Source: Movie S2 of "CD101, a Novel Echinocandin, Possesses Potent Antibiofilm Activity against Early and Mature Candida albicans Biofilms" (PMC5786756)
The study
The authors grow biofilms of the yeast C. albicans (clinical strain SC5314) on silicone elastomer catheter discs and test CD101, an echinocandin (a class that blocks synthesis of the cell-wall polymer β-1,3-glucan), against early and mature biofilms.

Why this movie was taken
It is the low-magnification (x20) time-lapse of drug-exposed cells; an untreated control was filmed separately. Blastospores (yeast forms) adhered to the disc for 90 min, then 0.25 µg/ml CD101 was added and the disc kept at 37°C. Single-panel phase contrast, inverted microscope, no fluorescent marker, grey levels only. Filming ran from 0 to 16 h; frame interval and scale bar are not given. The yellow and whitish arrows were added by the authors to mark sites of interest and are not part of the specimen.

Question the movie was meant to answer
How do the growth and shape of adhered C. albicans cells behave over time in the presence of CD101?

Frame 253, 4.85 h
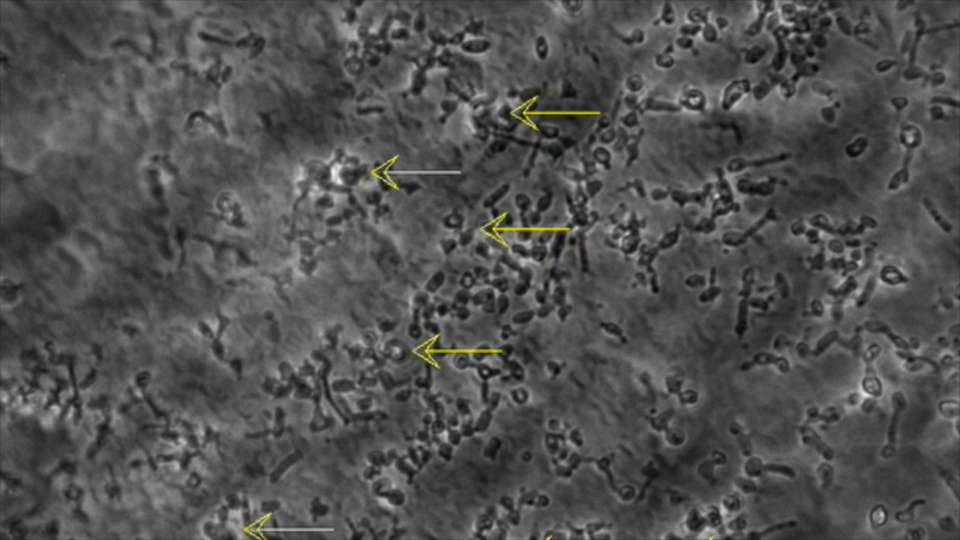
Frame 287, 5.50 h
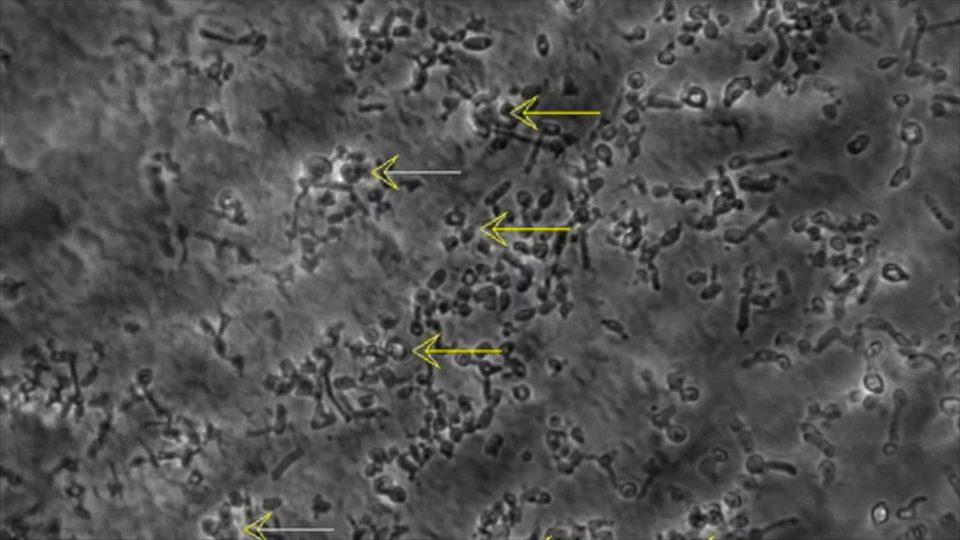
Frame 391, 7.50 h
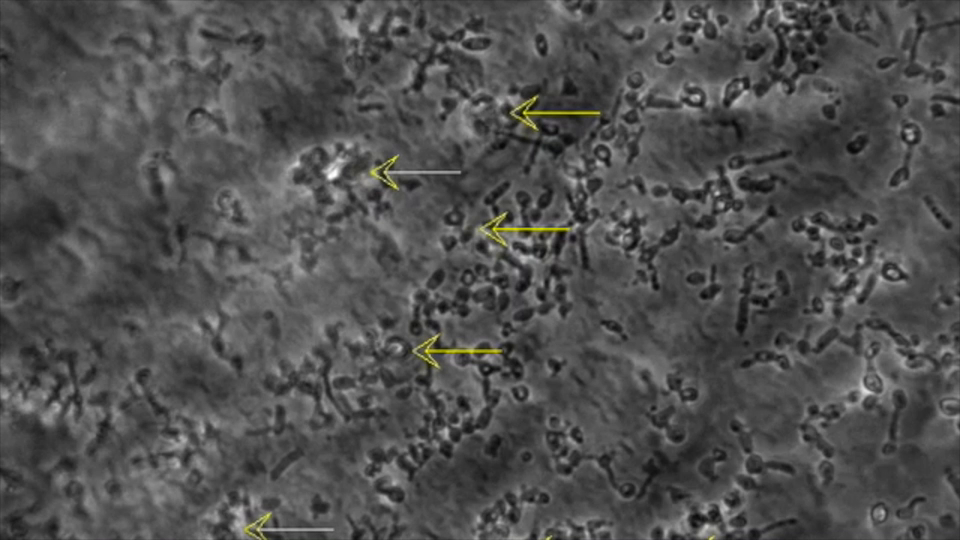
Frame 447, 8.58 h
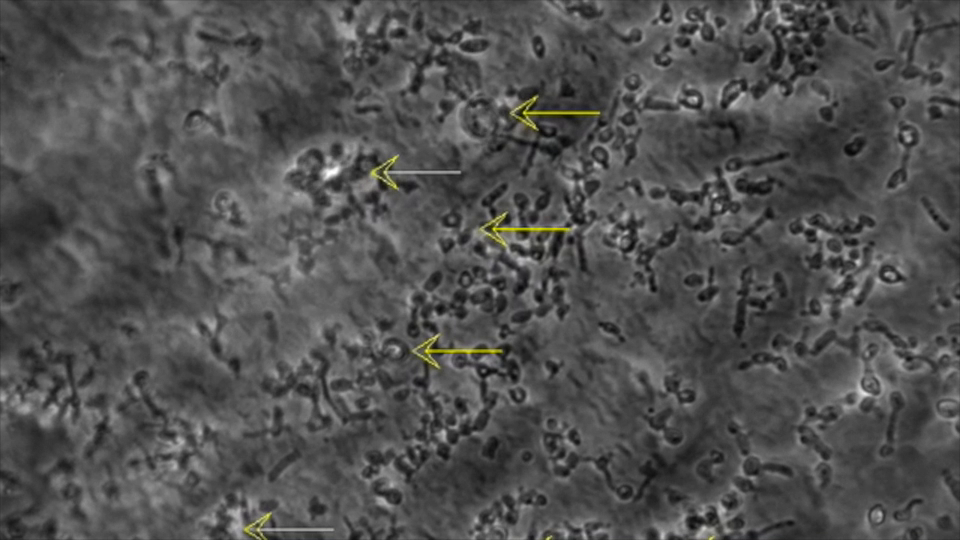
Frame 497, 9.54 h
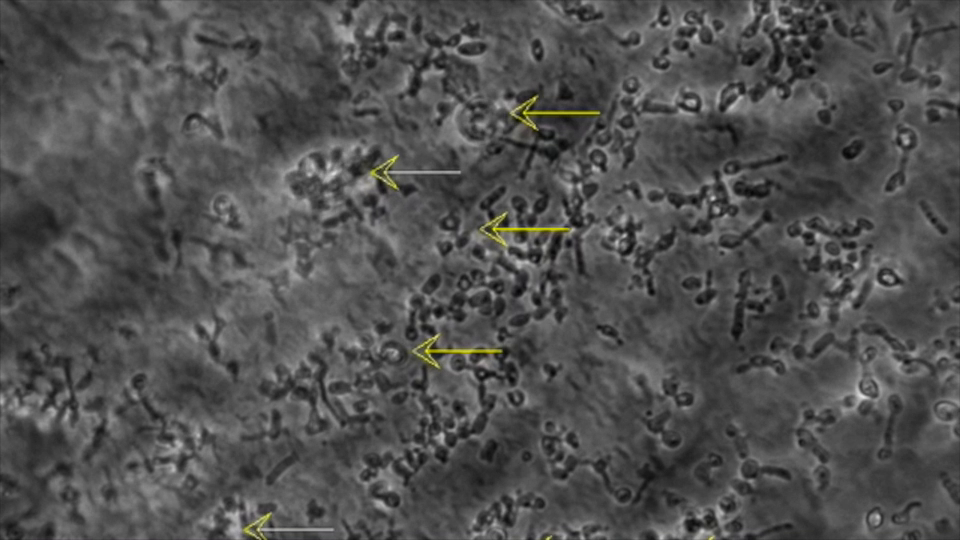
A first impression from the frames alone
A giant body forms over hours, then switches its interior in one step without shrinking. Seen: a pale arch closes into an oval, which widens to more than two yeast widths by about 8.8 h with shifting grainy contents. At about 11.8 h the interior turns bright and lumpy inside a dark rim within one ten-minute step, and the outline is kept to 16 h. The far-right tip recoiled when it failed, and this body did not. Inference: its boundary had probably stretched irreversibly or been reinforced, for example with chitin, so permeabilisation no longer lets it recoil. A giant protoplast extruded from a cell, fused protoplasts, or several cells inside a shared boundary are alternatives. Such expansion also needs a large supply of new membrane, which would mean secretion continued while tip extension was blocked.

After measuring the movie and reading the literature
One drug-swollen yeast body brightens and goes quiet
In one film of Candida under a wall-blocking drug, one rounded body swelled over hours to roughly three yeast widths with churning contents, then turned bright inside between two images about nine minutes apart and went nearly quiet, without shrinking on the one side that could be measured.

What could not be tested comes first: there is no membrane dye, wall stain or 3D data, and no local focus test was made. Cause is therefore inferred, from one body.

Echinocandins weaken the glucan wall that resists turgor, so swelling and bursting are expected. The first reader proposed something more specific: a giant body grows, then changes its interior in one step while keeping its outline.

Growth and the abrupt change are real. The body arises in an overlapping clump and reaches about 41 px, 2.6-3.3 yeast widths, with fastest expansion at 7-9 h. Its contents move strongly at 7-11.7 h, above every one of 400 random discs, though not exceptionally before 5 h. Between images 607 and 615, about nine minutes apart at 11.8 h, the interior brightens; the change is 26 times the median disc, with settling over about three images. Whole-field sharpness and brightness do not change. Motion then falls to just above the 95th percentile.

The outline is less certain. The lower-left edge does not move inward (20.5 to 21.0 px), but the all-angle median moves from 20.0 to 22.25 and then 21.1, the left edge shifts outward and the double top ring becomes single. 'Without shrinking' holds for the measured side only.

The best reading, about 0.55, is sudden loss of membrane integrity or turgor, with a residual boundary holding the shape. A cluster of cells or a local height change remains possible. A smaller body also brightens in one image, 74 to 133, but shows no clear stop of motion and its size change is undecided. The x63 body swells and churns, but loses part of its rim and darkens. A third small cell brightens and looks smaller. Of four bodies followed, only the target shows brightening without shrinkage, so this is no general rule. S4 has a swollen body without a clear switch; the few control frames viewed have none.

Irreversible stretch, chitin reinforcement and ongoing secretion are untested; a chitin rise is established for echinocandins elsewhere.

The authors arrow this body in the movie and FIG 5 as bulging or deformed. Death without lysis is known in echinocandin-treated fission yeast and delayed lysis in C. albicans hyphae. What is left is one time-resolved example, showing that this body still expanded and churned hours after extension was said to stop 'within minutes'.

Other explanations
1. Several swollen cells sharing an apparent outline: about 0.22. For: clump of about five cells at the origin, lobed contents, double ring at the top. Against: the whole interior changes in the same image and a smooth rim appears.
2. Local change of height or tilt: about 0.15. For: dark rim with bright centre can be a focus effect; left edge and top ring shift, all-angle radius changes. Against: motion falls at the same time; neighbours look unchanged by eye; whole-field sharpness unchanged. Whole-field measures cannot exclude it, and no local test was run.
3. Droplet, debris or passive motion in a fluid vacuole: about 0.05. Against: prolonged change above every random disc at 7-11.7 h (10.4 v maximum 8.9; 8.7 v 5.6).
4. Whole-field focus, exposure or splice artefact: about 0.03; opposed by checks.
Extruded or fused protoplasts are forms of the best explanation and cannot be separated. Chitin reinforcement: cannot tell.

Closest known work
Nearest opened: PMC5786756 (source; passages). Same body, arrowed as bulged; what is left is its timing, motion and abrupt switch.
PMC8706178 (passages): fission yeast under echinocandins swell and round; time-lapse separates lysis from death without lysis, the latter perhaps a general change of membrane permeability. Different: other species, those cells shrank, no giant body with retained edge.
PMC12884456 (passages): C. albicans hyphae in caspofungin keep growing, begin lysing at 4-8.75 h, then budding growth follows. Different: tips followed with a cytosol reporter; no giant-body switch in the passages read.
PMC2271054 (passages): echinocandins raise chitin, which can rescue C. albicans; bears only on the untested reinforcement idea.
Not opened: PMC11069582 and PMC13321839 (search abstracts; Aspergillus tip lysis); Kaneko et al. on micafungin, cited by the source.
Left as new: one time-resolved example. Ten keyword searches of open papers cannot show that nobody has reported it.

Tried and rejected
Rejected as sole cause of the switch: whole-field focus jump, exposure change, drift, repeated or spliced frames. Not rejected: local height change.
Step detection over the field gave 192 events, many in the moving heap or at field jumps, so it is not a count of deaths; the target ranked second.
Unsuccessful: size change of the smaller body (scatter too wide); S3 activity is weakened by large field drift, and S3 outline loss was judged by eye, not measured.
The first reader's recoiling far-right tip: a cell near (891,278) looks smaller with a bright centre between frames 137 and 145; whether it is the same tip is uncertain and its size was not measured.
Random discs were not restricted to cells and could overlap the body or heap.

